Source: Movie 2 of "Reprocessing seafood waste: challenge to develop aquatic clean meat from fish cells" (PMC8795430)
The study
The authors grow a cell line, deSc, from fin tissue of the thread-sail filefish Stephanolepis cirrhifer. They culture it in different combinations of medium, serum and flask coating, without gene transfer, and film the cells, with cultured fish meat as the long-term aim.

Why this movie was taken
It is one of a series of time-lapse movies, each under a different culture condition. According to the methods, cells were seeded in L-15 medium with 10% fetal bovine serum; 24 h later they were washed and given the test medium. The condition listed for this movie is AIM V medium with 10% fetal bovine serum in a collagen I coated flask, at 25 °C without added CO2. Single panel, greyscale transmitted light, no stain or fluorescent marker. The methods give one picture every 60 s; the file repeats each picture about three times. No clock or scale bar is visible in the two frames checked, and the time of the first frame after the medium change is not stated. The paper gives cell size as about 20–50 µm.

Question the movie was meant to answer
Do the shape, arrangement or behaviour of the cells change over time in this medium, and if so, how?

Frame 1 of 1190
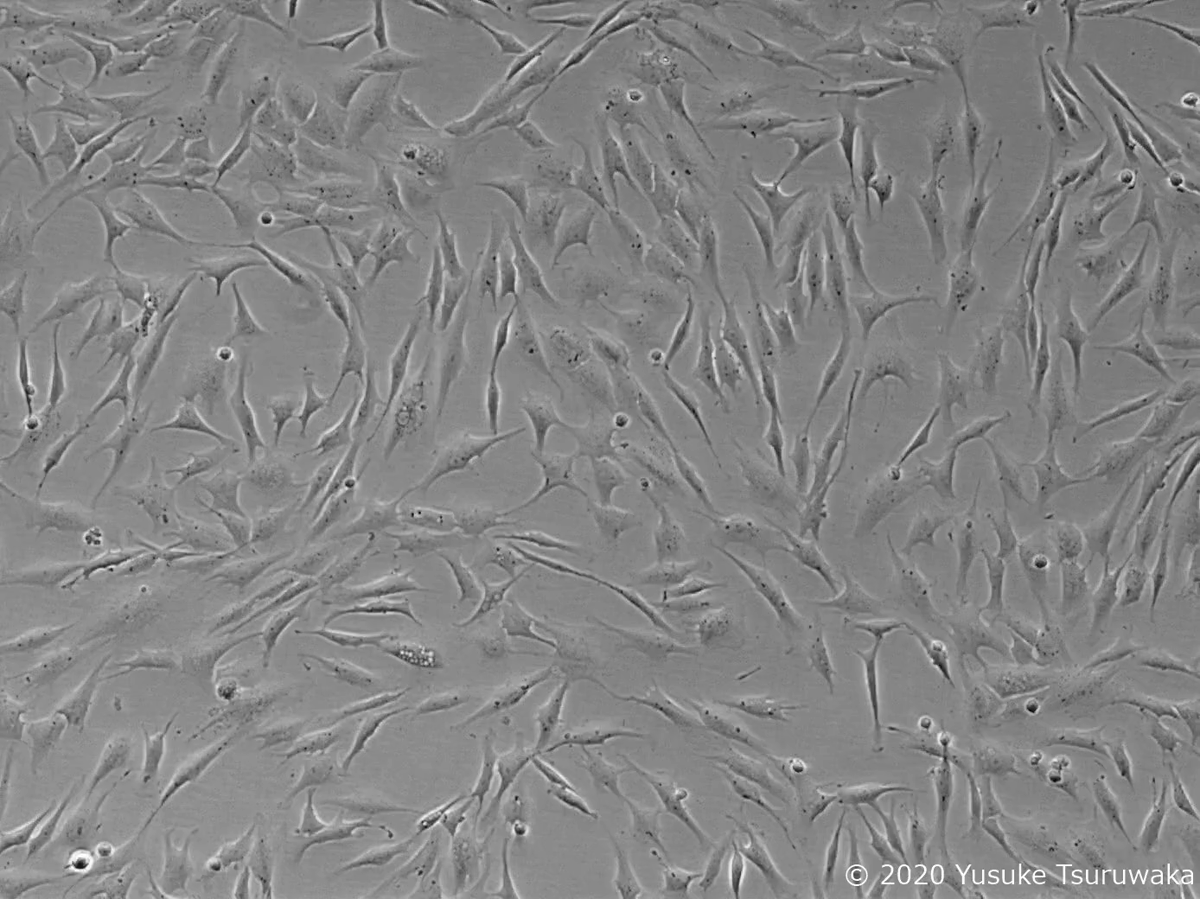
These deSc cells from filefish fin behave as a population of fibroblast-like cells that have attached to collagen I and spread across it. In fibroblasts generally, integrins grip the collagen, actin-driven protrusions pull the front forward, and myosin contraction draws in the rear, leaving a tapered tail. Serum supplies growth and adhesion factors. The test is whether AIM V, a medium developed for immune cells, lets these fish cells keep their shape, crawl, divide or reorganise. Its bicarbonate buffering may also be strained without added CO2, though that is my guess.

At the start the culture is well attached but not confluent: most cells are spindles or several-armed stellate forms, with bare collagen between them. Neighbouring spindles already lie parallel in small streams that point in different directions, probably because elongated cells steer along one another on contact. Broader, thinner cells lie among them, so spreading and tension differ from cell to cell. A few cells hold many granules or vacuoles, which could be lipid, lysosomes or stress. The scattered small, bright, round bodies may be dying or poorly attached cells, or debris; some larger ones could be mitotic. A single frame cannot separate these, nor show which cells are moving.

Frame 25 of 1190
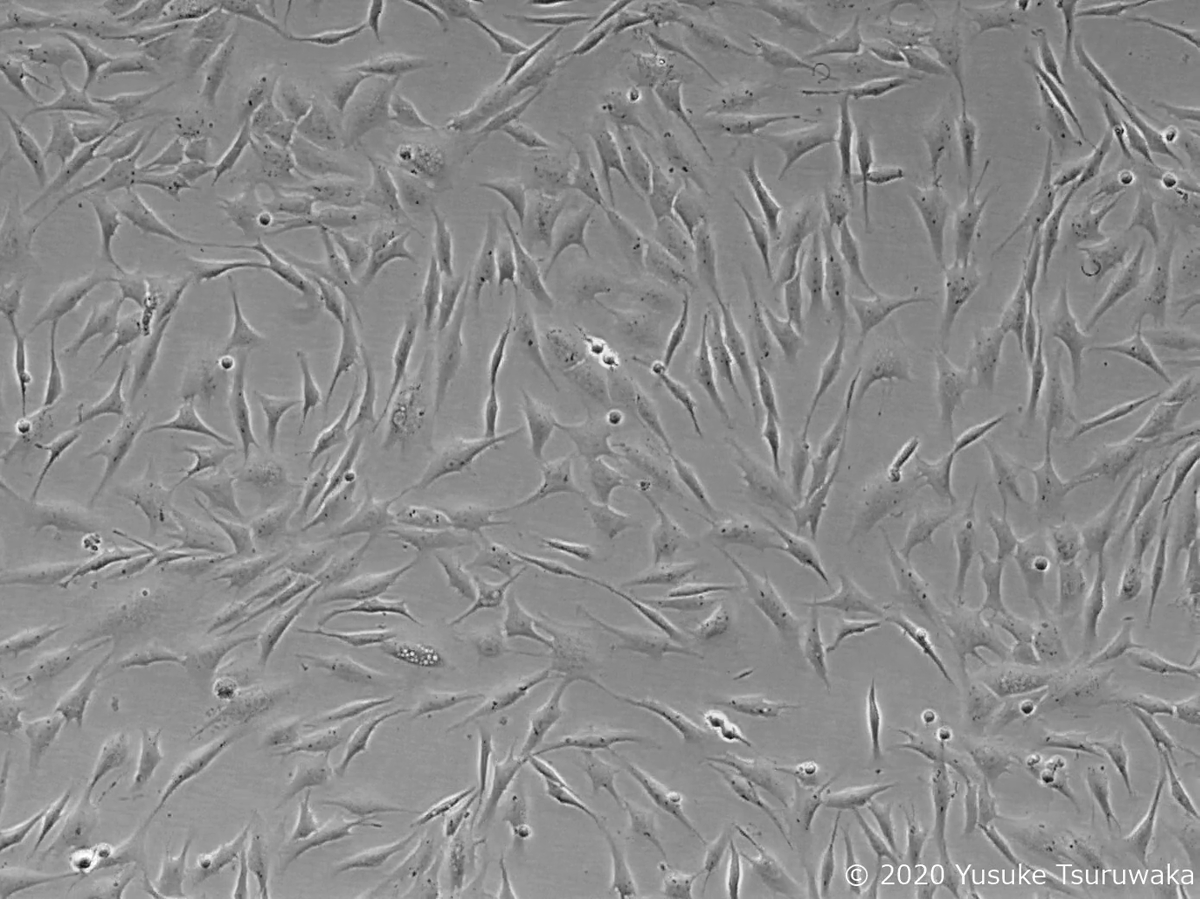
At least two deSc cells have probably entered mitosis and are now dividing, a first sign that the culture can proliferate in this medium. Each began as a flattened cell, one at the centre of the culture and one below it, then drew in, became thick and refractile, and is now a pair of bright, touching lobes. In animal cells generally, mitotic entry loosens adhesions and stiffens the actomyosin cortex, then a contractile ring pinches the cell in two. Apoptotic blebbing could look similar; two daughters respreading would rule it out. Every frame sampled carries a new picture, so at 60 s per picture rounding to cleavage took roughly ten minutes, quick but reasonable for mitosis.

Elsewhere, an isolated spindle released its contact with a neighbour and shortened, probably as its adhesions let go and myosin contracted the cell. The parallel streams persist, with cells making only small shifts. Most small round bodies neither divided nor spread, which makes dead cells or debris likelier than mitosis.

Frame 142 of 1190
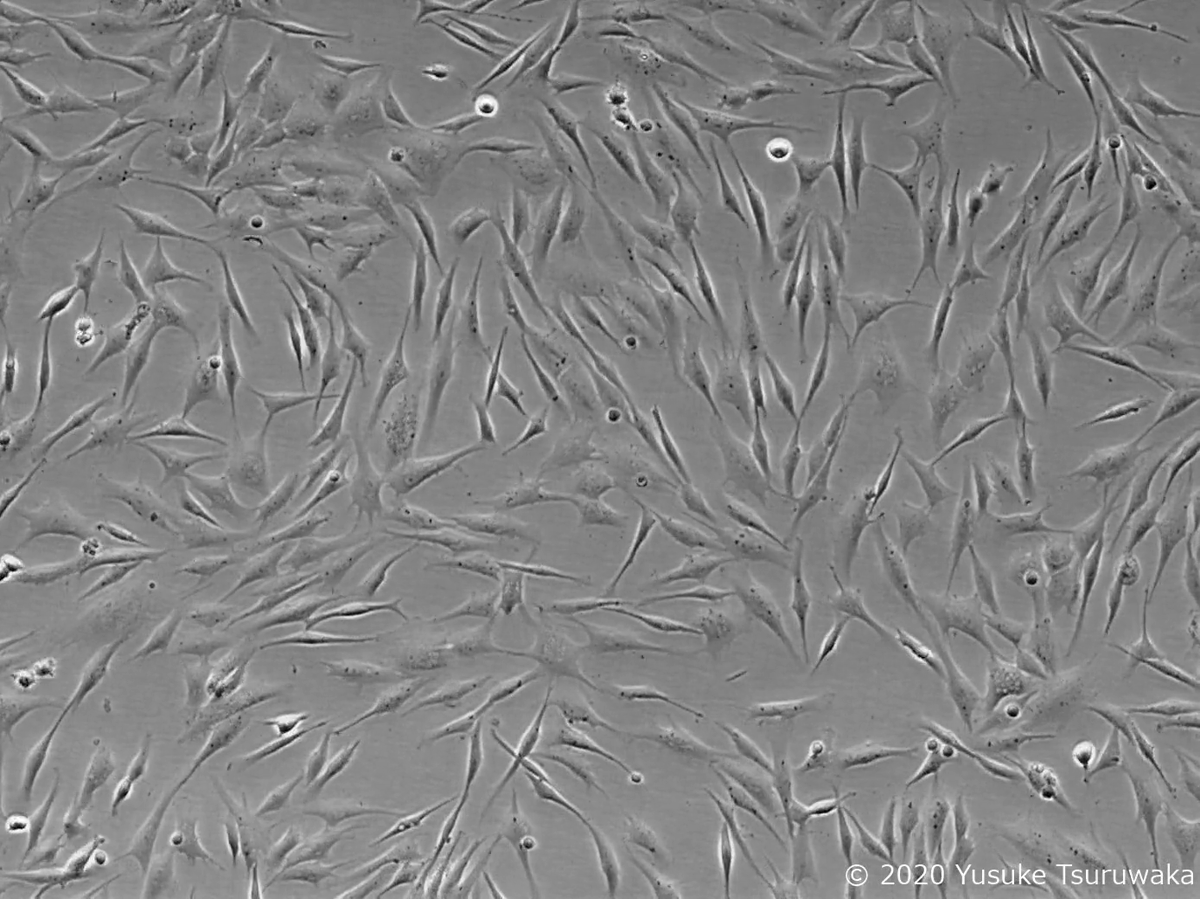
The deSc cells are proliferating in AIM V with serum. Beside a long spindle near the centre of the culture, one cell rounded up and cleaved, and its two daughters flattened into small, angular cells that then lengthened into spindles. That respreading rules out apoptosis for this cell. The two earlier bright pairs also lost their refractility, as expected if their daughters re-adhered. Divisions are unsynchronised: near the left edge another rounded cell is now a pair, while several single round cells are probably in mitosis.

After cleavage, the daughters presumably rebuild integrin adhesions and actin protrusions on the collagen. Neighbouring spindles crawl, pivot and slide past one another, yet the streams keep their general directions, so alignment survives exchange of individuals. Small round bodies, such as one below the central stream, stay put without dividing, favouring debris or dead cells. At 60 s per picture, the central cell took about 20 minutes from rounding to cleavage and roughly another ten to flatten, an ordinary pace for mitosis.

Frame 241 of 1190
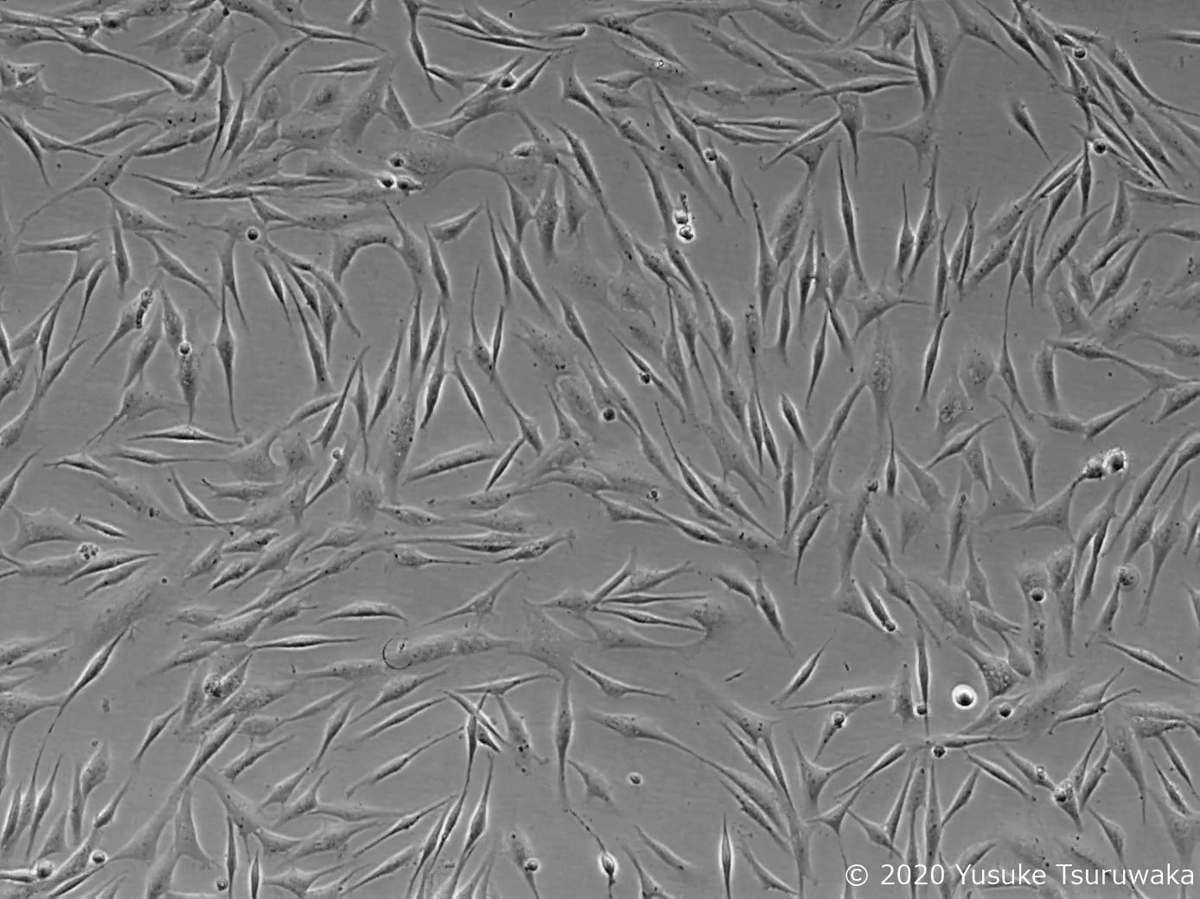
The deSc cells keep cycling through division and crawling, so the population renews its streams while it moves. The two brightest round cells near the top of the culture cleaved, and their daughters had flattened into spindles by mid-interval, confirming that these were mitotic. Beside the broad cell at upper left, a thickened spindle rounded up later and is now a touching pair. A new lobed pair in the upper central stream is probably dividing too, although its irregular surface leaves blebbing death possible. One round cell at lower right has stayed round much longer, perhaps in delayed mitosis or losing adhesion.

Most newly spread daughters become slender and settle alongside neighbours, probably because contact and crowding favour polarity along the shared axis. Central spindles slide lengthwise and still converge into a fan. Gaps close in some places and open in others, so division has not yet produced confluence. The broad, flat cells persist among the spindles.

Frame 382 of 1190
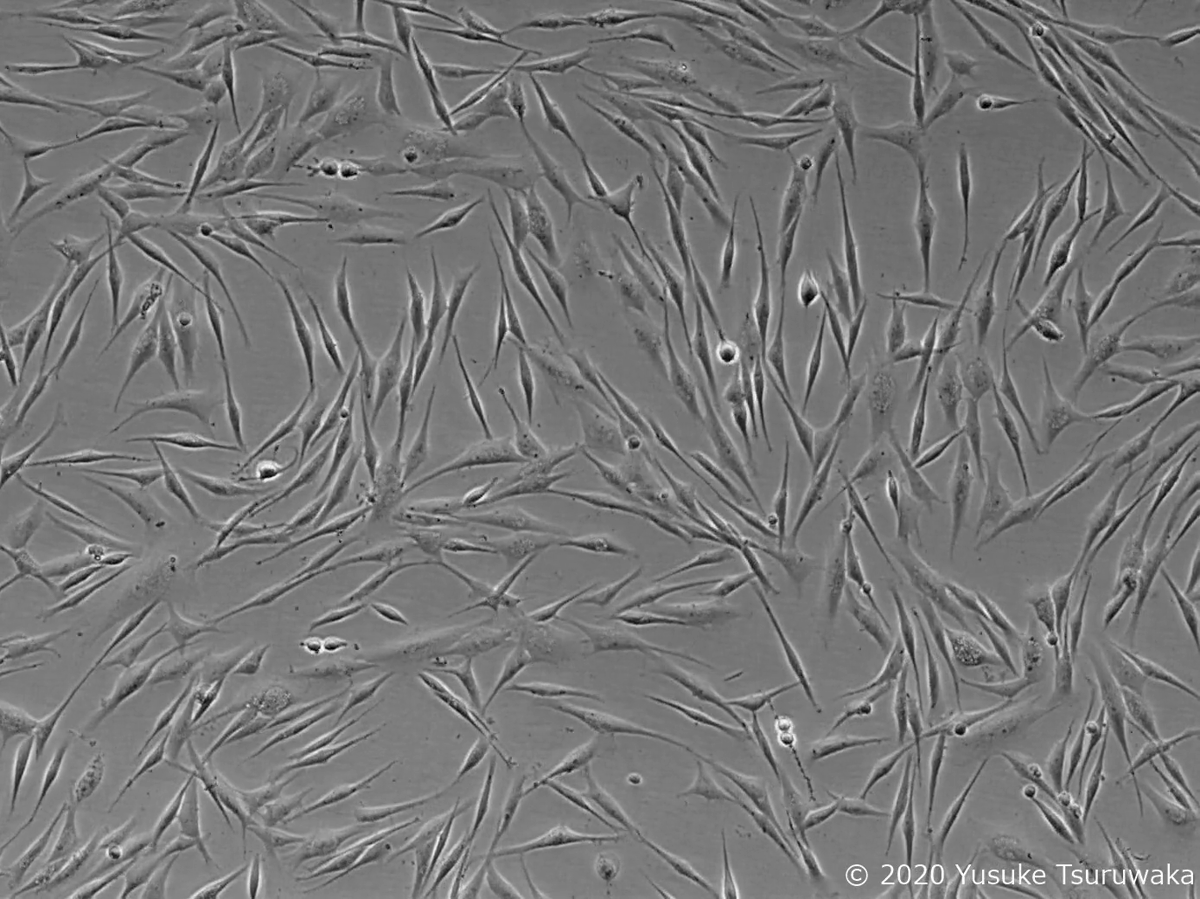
The deSc culture keeps proliferating, and its flat, spread cells can round up for division too, though not always cleanly. The long-rounded cell at lower right had been one of these: after about 40 minutes round it cleaved into irregular lobes, which re-spread beside the granular cells, so slow mitosis can still succeed. At the junction of streams left of centre, another withdrew its spread edges, rounded up and then split unevenly: one part re-spread as a small cell, while the other broke into dark fragments that stayed behind. This could be a faulty division with one daughter lost, or heavy blebbing by a surviving cell. The lobed upper-central pair flattened among new spindles, making division likelier than blebbing death.

Near the point where the central spindles converge, successive cells rounded, paired and flattened, yet the fan survived. Daughters are probably guided by neighbours as they rebuild adhesions and polarity. Three new touching pairs, including one beside the broad upper-left cell, and further rounded cells show that division continues asynchronously. Many cells now look slimmer, perhaps from crowding, but gaps remain because cells crawl as well as multiply.

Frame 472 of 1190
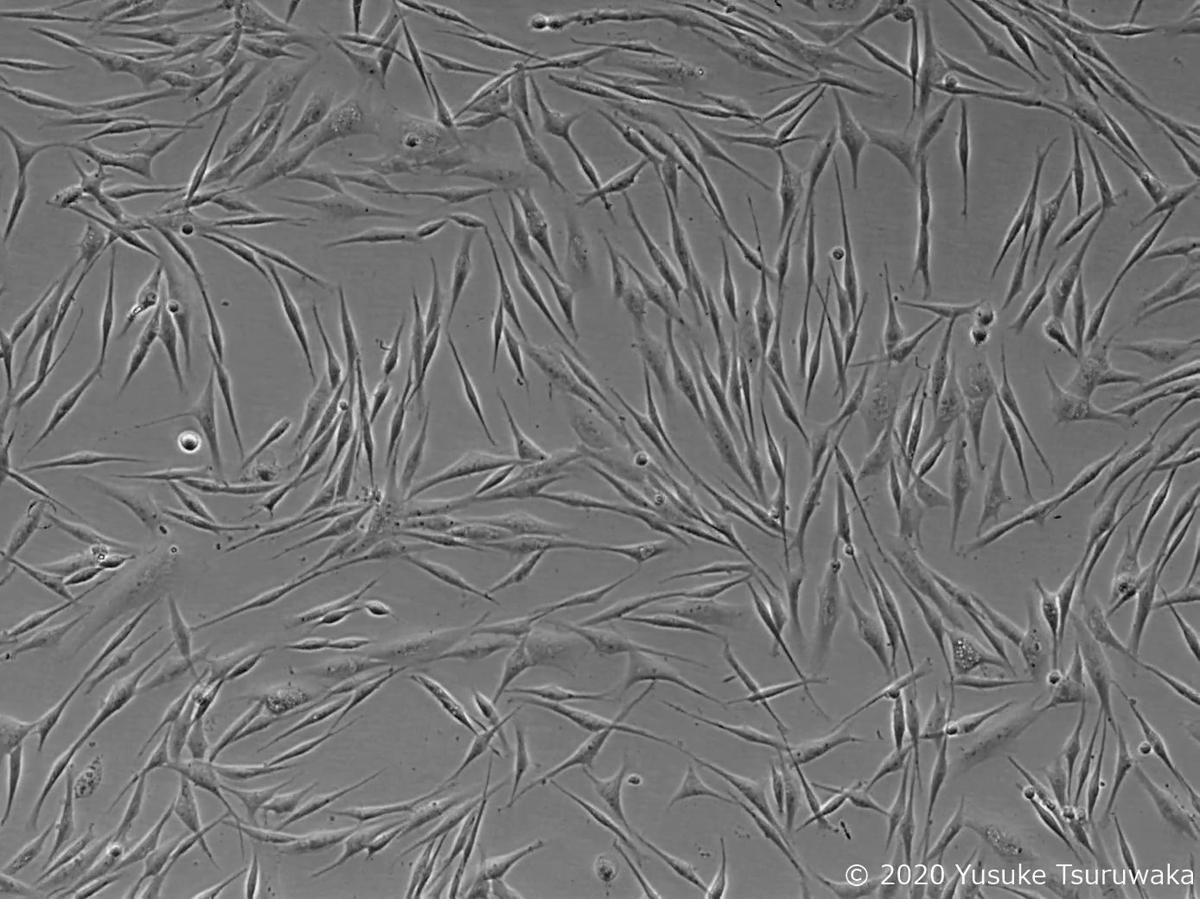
The deSc cells are still dividing, and the axis of division now helps explain why the streams survive. Two rounded cells in the central fan each cleaved along the direction of the fan, and the daughters soon flattened back in line with it. A spindle in the vertical chain at upper right and an oblique one at the edge of the right-hand gap also split roughly along their former long axes. In many animal cells, retraction fibres and residual adhesions preserve the interphase shape and orient the mitotic spindle [PMC4910015]; that probably happens here, so daughters start out aligned.

Another cell near the fan is now a vertical pair, and a spindle at left has rounded up, probably entering mitosis. Long rounding ends in different ways. A top-edge cell stayed round for about 45 minutes, against some 15 for its neighbours, and still cleaved. A round cell left of centre never divided: its halo widened, then it abruptly lost its refractility and left a dark, granular body, which fits swelling and lysis better than blebbing apoptosis. The fan is more tightly packed, but crawling still leaves open collagen elsewhere.

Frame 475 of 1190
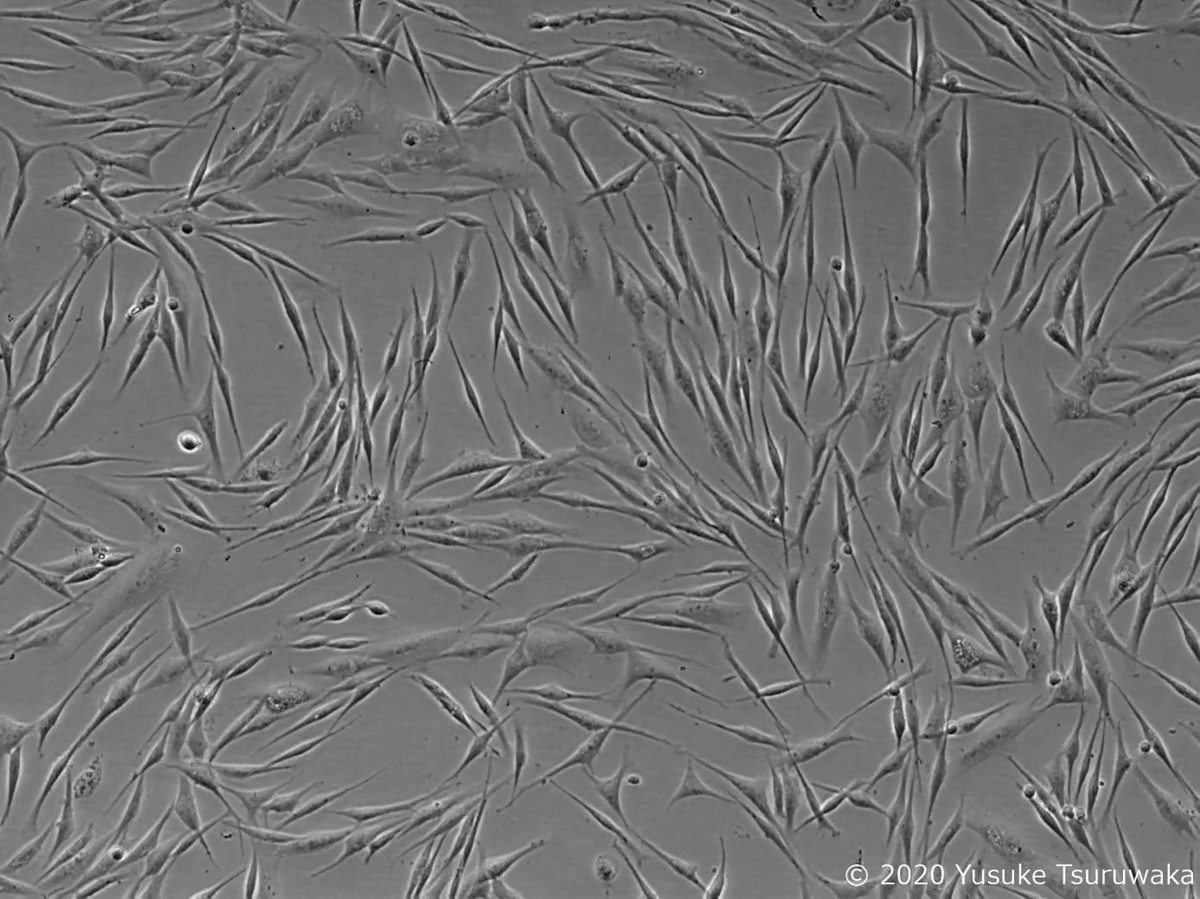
The deSc daughters are leaving mitosis and re-attaching, but so short a step catches only one clear case. In the touching pair right of centre, just above the broad, granular flat cells, the two round, refractile lobes have dimmed and become angular, and the lower daughter is now drawn to a point. This favours completed division over blebbing death. Underneath, the mitotic cortex is probably relaxing while integrin adhesions and actin protrusions rebuild on the collagen. Whether the daughters will keep the axis of their pair cannot be judged yet.

The interval spans about three pictures, or three minutes at the stated rate. A visible loss of height in that time fits earlier daughters here, which flattened within roughly ten to twenty minutes of cleavage.

Elsewhere the spindles shifted only slightly, and the central fan, the other streams and the gaps are unchanged. Crawling is therefore slow compared with post-mitotic re-spreading. The heavily granular cell at lower right also stays attached, with no sign of imminent death.

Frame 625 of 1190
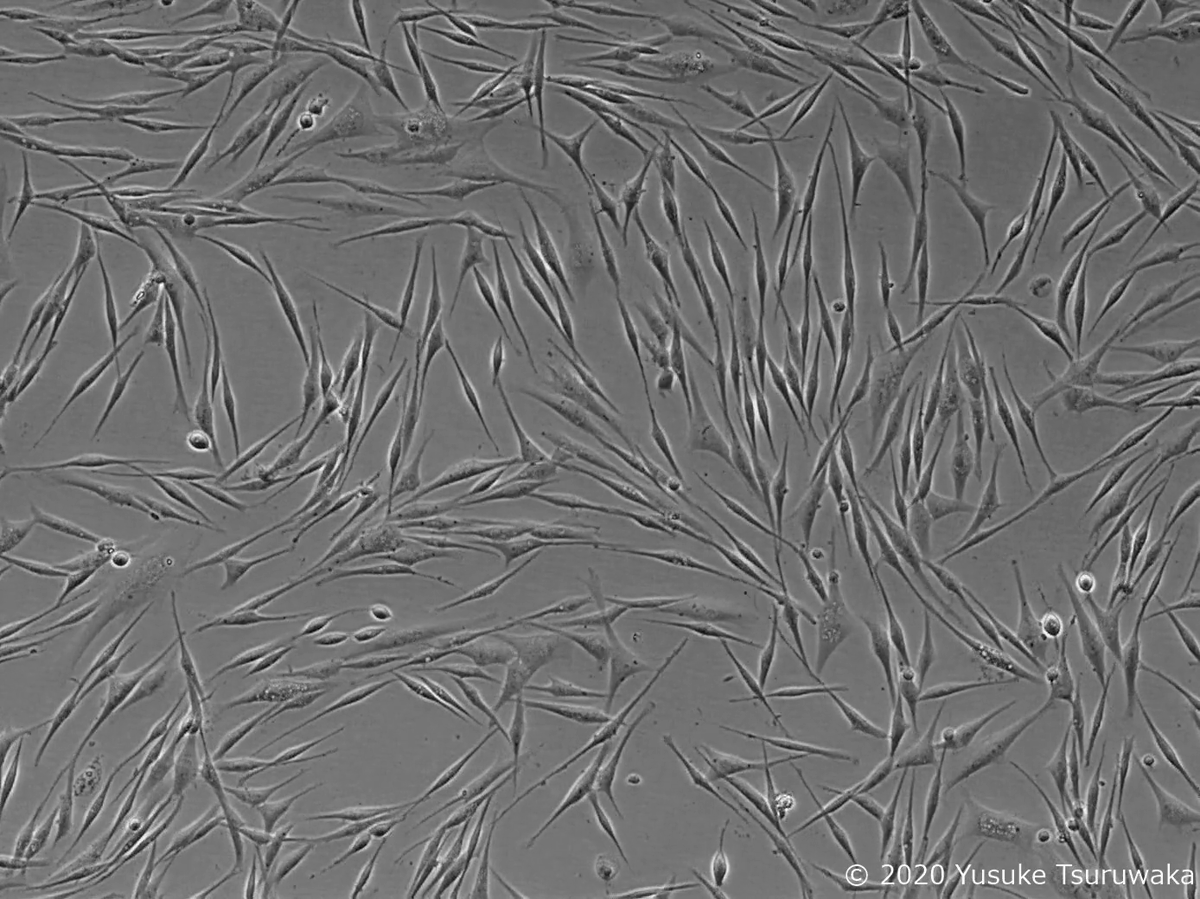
The deSc culture is still dividing, but cleavages are clearly fewer than in the preceding intervals, and rounded cells now follow different courses. In the central fan, one cell rounded, split along the fan and flattened back into it. At the right, one of three neighbouring cells that rounded up cleaved and re-spread quickly, while the other two are still round and undivided. Those two may be held in mitosis, perhaps by the spindle checkpoint, or losing adhesion. The bright round cell at left, beside the long spindles, has also stayed undivided throughout, so it is probably arrested or dying.

Low in the culture, one cell has become a cluster of small refractile blebs, the best candidate so far for apoptosis, although its outcome is not yet visible.

The broad granular cell at lower right narrowed into a spindle aligned with its stream. Its granules therefore do not prevent it from repolarising, presumably by reorganising actin and adhesions. Streams persist and gaps remain, consistent with crawling redistributing the new cells.

